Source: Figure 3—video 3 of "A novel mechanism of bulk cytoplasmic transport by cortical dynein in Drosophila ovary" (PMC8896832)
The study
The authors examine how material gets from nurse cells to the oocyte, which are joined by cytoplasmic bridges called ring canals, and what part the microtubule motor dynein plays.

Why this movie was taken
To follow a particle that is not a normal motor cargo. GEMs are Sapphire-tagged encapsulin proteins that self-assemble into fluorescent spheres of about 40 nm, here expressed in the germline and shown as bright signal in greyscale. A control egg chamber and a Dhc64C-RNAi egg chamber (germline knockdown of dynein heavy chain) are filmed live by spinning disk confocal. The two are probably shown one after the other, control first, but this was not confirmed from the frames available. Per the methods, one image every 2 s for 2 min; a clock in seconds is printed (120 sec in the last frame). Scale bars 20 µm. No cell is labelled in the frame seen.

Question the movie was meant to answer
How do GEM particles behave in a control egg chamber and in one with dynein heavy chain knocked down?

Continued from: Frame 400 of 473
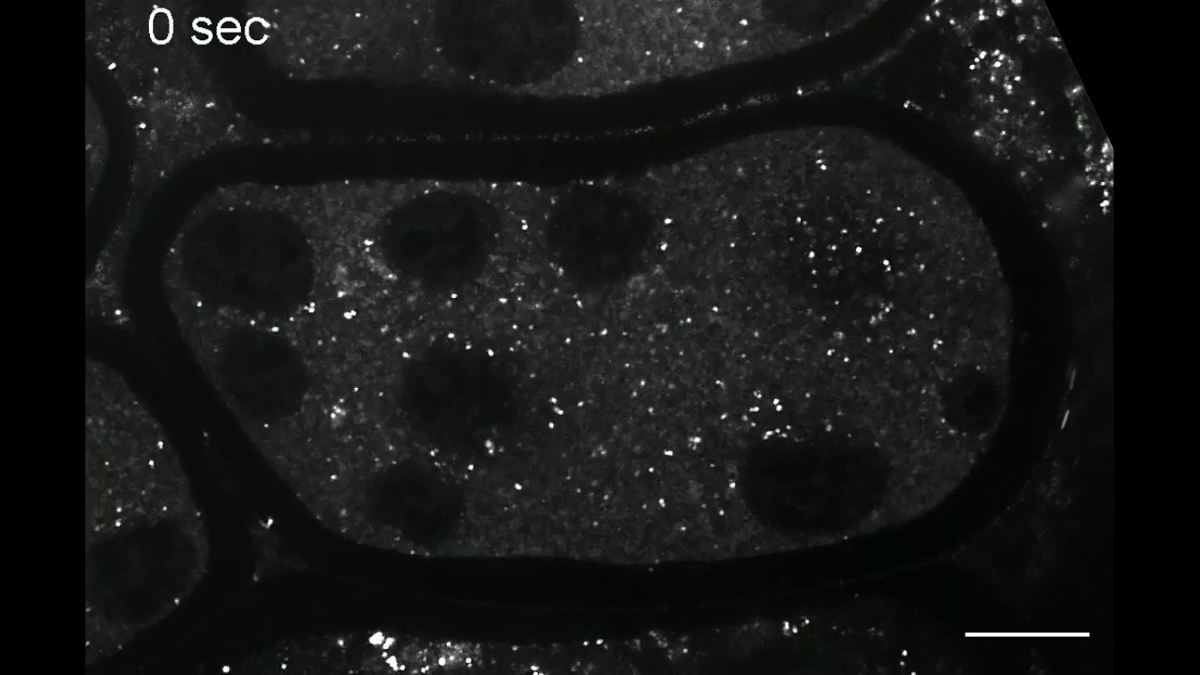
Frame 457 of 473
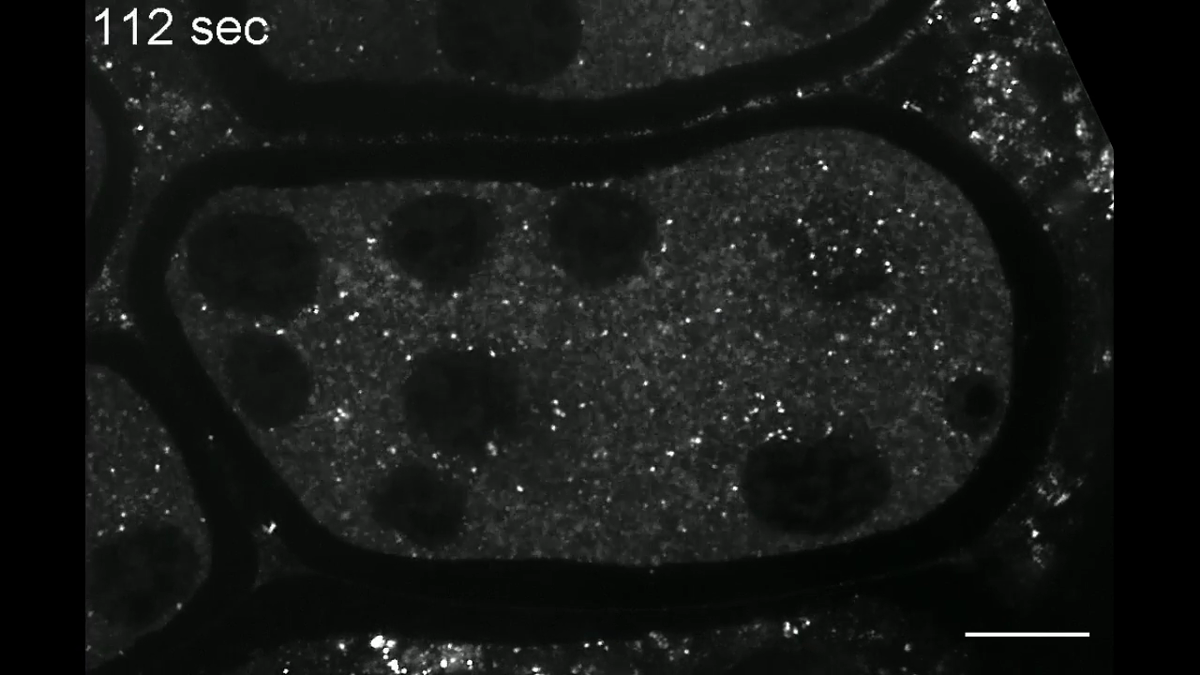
The dynein-depleted germline keeps its GEM clusters in place throughout the replay, not just at its two ends. The constellation over the dim posterior nucleus and the arc above its large neighbour stay recognisable at every step from 0 to 112 s, so the start-to-end match does not hide a slow excursion and return. Some spots dim without leaving their sites, probably through bleaching or a small focus change. This is the same recording, so it adds detail rather than independent evidence.

The two most anterior nuclei end about 1 µm away, partly toward the posterior, while the large posterior nucleus shifts by only about a third of that, so the tissue deforms slightly rather than drifting as one block. With no cluster running past the nuclei and no mass forming in the oocyte, this motion is a poor substitute for the missing drive.

Because GEMs have no expected dynein adaptor, their arrest is easier to explain by loss of whatever stirs the cytoplasm than by lost cargo binding. In the control, neighbouring clusters moved largely independently, so that stirring could be local pushing by microtubules or organelles rather than one broad current. Clusters sticking to dynein-carried organelles, or a cytoskeleton altered by long knockdown, remain possible.

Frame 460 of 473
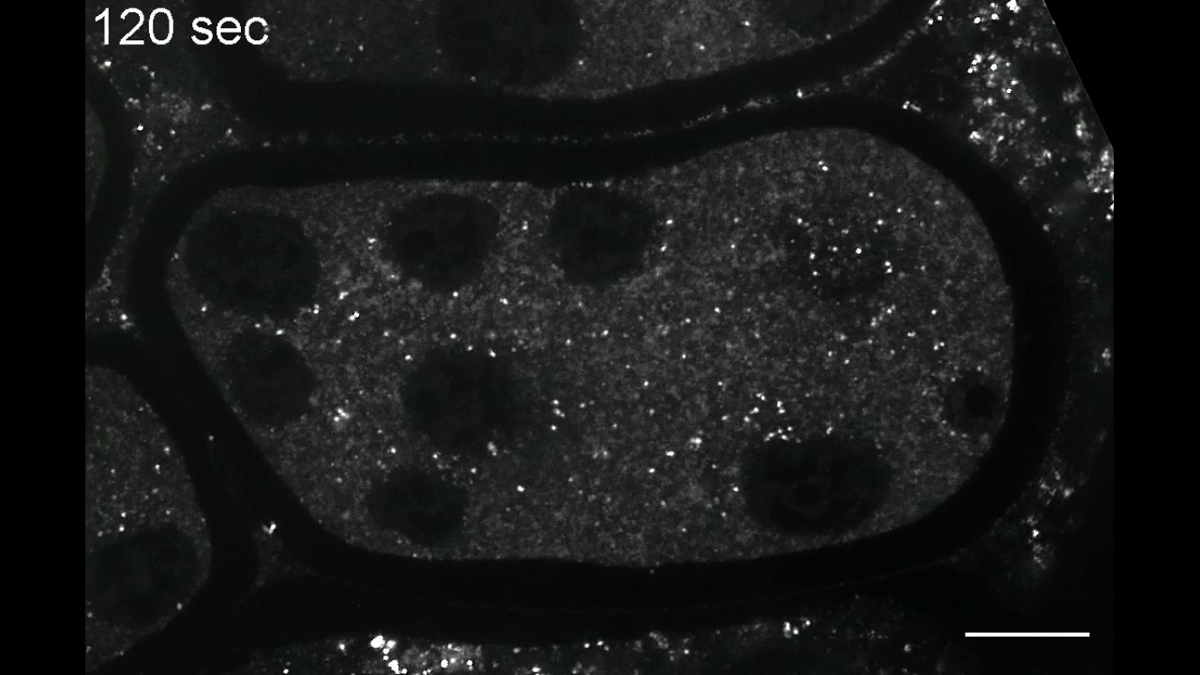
The dynein-depleted germline keeps its GEM clusters in place to the end of the replay: from 112 to 120 s they shift by only about 0.1 µm, close to the limit of measurement, and the oocyte still gathers no central mass. Control nurse-cell clusters moved about 0.26 µm over the same 8 s, so even this short interval shows a difference, but a small one. The stronger contrast is the full 2 min, when control clusters typically ended more than 1 µm from where they began and the oocyte built its mass, against about 0.35 µm here, part of it tissue drift.

The fine speckle flickers from one image to the next while the clusters stay put. What persists of its pattern after 2 s persists nearly as well after 40 s, so most of the flicker is probably noise or compression, and whether small GEMs still diffuse cannot be told. Loss of dynein thus appears to remove directed movement and the oocyte's central mass, without showing that all particle motion stops. With one chamber per genotype, how dynein drives the motion remains an inference.

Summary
Nurse cells feed the oocyte through ring canals. GEMs, foreign 40 nm spheres with no expected dynein adaptor, test whether the cytoplasm can move material without selecting it as cargo.

The control oocyte was already GEM-rich at 0 s. Over 2 min, nurse-cell clusters typically shifted by more than 1 µm around nearly still nuclei. Some ran straight at about 0.13 to 0.2 µm/s, equally toward and away from the oocyte, while others stayed put. The row between the posterior nurse cells re-spaced into fewer, larger clusters without losing total cluster area. Oocyte clusters formed a loose group by about 56 to 62 s and a dense central mass by 112 to 120 s, with no net inward travel of the clusters that could be followed.

With dynein heavy chain depleted, fine speckle reached the posterior end, but no GEM-rich oocyte was visible at 0 s. Clusters moved only about 0.35 µm in 2 min, much of it shared tissue drift; none ran, and no mass formed.

Dynein probably powers, directly or indirectly, a force that moves cytoplasm and the GEMs in it. Each recording was played twice, so the replays are not independent evidence.

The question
In the control, many GEM clusters move within 2 min and the oocyte builds a central mass. In the dynein knockdown, clusters stay almost in place and the oocyte concentrates none. The movie answers the descriptive question clearly for clusters of about 0.7 µm in one chamber per genotype: control frames 100 to 188, repeated in 190 to 272, and knockdown frames 319 to 398, repeated in 400 to 460.

It answers the mechanism only partly. No cluster could be followed through a ring canal here, single particles were not tracked, and neighbouring control clusters moved largely independently rather than as one stream. Companion recordings of the same study help: one shows GEMs passing through a nurse cell-oocyte canal, and another shows nurse-cell microtubules still present but motionless in *Dhc64C-RNAi* while control ones rearrange. Moving microtubules that push cytoplasm would fit all three, but flow is inferred, and altered oocyte growth may contribute to the missing cap.

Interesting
1. Control GEM clusters build an irregular central mass in the oocyte while the fine speckle weakens and tracked clusters do not converge. Aggregation onto clusters already there is likelier than a current sweeping large clusters inward; the mass is secure, though focus and saturation affect its apparent size, and its cause is uncertain. Volume imaging, photoconversion of oocyte or nurse-cell GEMs, and acute microtubule depolymerisation would test supply against local aggregation.

2. Control clusters often line up between nurse-cell nuclei and shuttle both ways, whereas knockdown clusters look more scattered and still. Dynein may place and move them along shared borders or microtubules, but differing optical sections could explain the pattern; confidence is low to moderate. Membrane, microtubule and ring-canal markers, with cluster mapping in many chambers, would test it.

3. Knockdown clusters stay within about 0.2 µm of their neighbours' drift, far less than free diffusion allows. Cytoplasm may cage them yet let single GEMs diffuse; the movie cannot show this, because the flicker of the fine speckle is mostly noise. Faster imaging with single-particle tracking by brightness, compared with fixed tissue, would separate diffusion from noise.

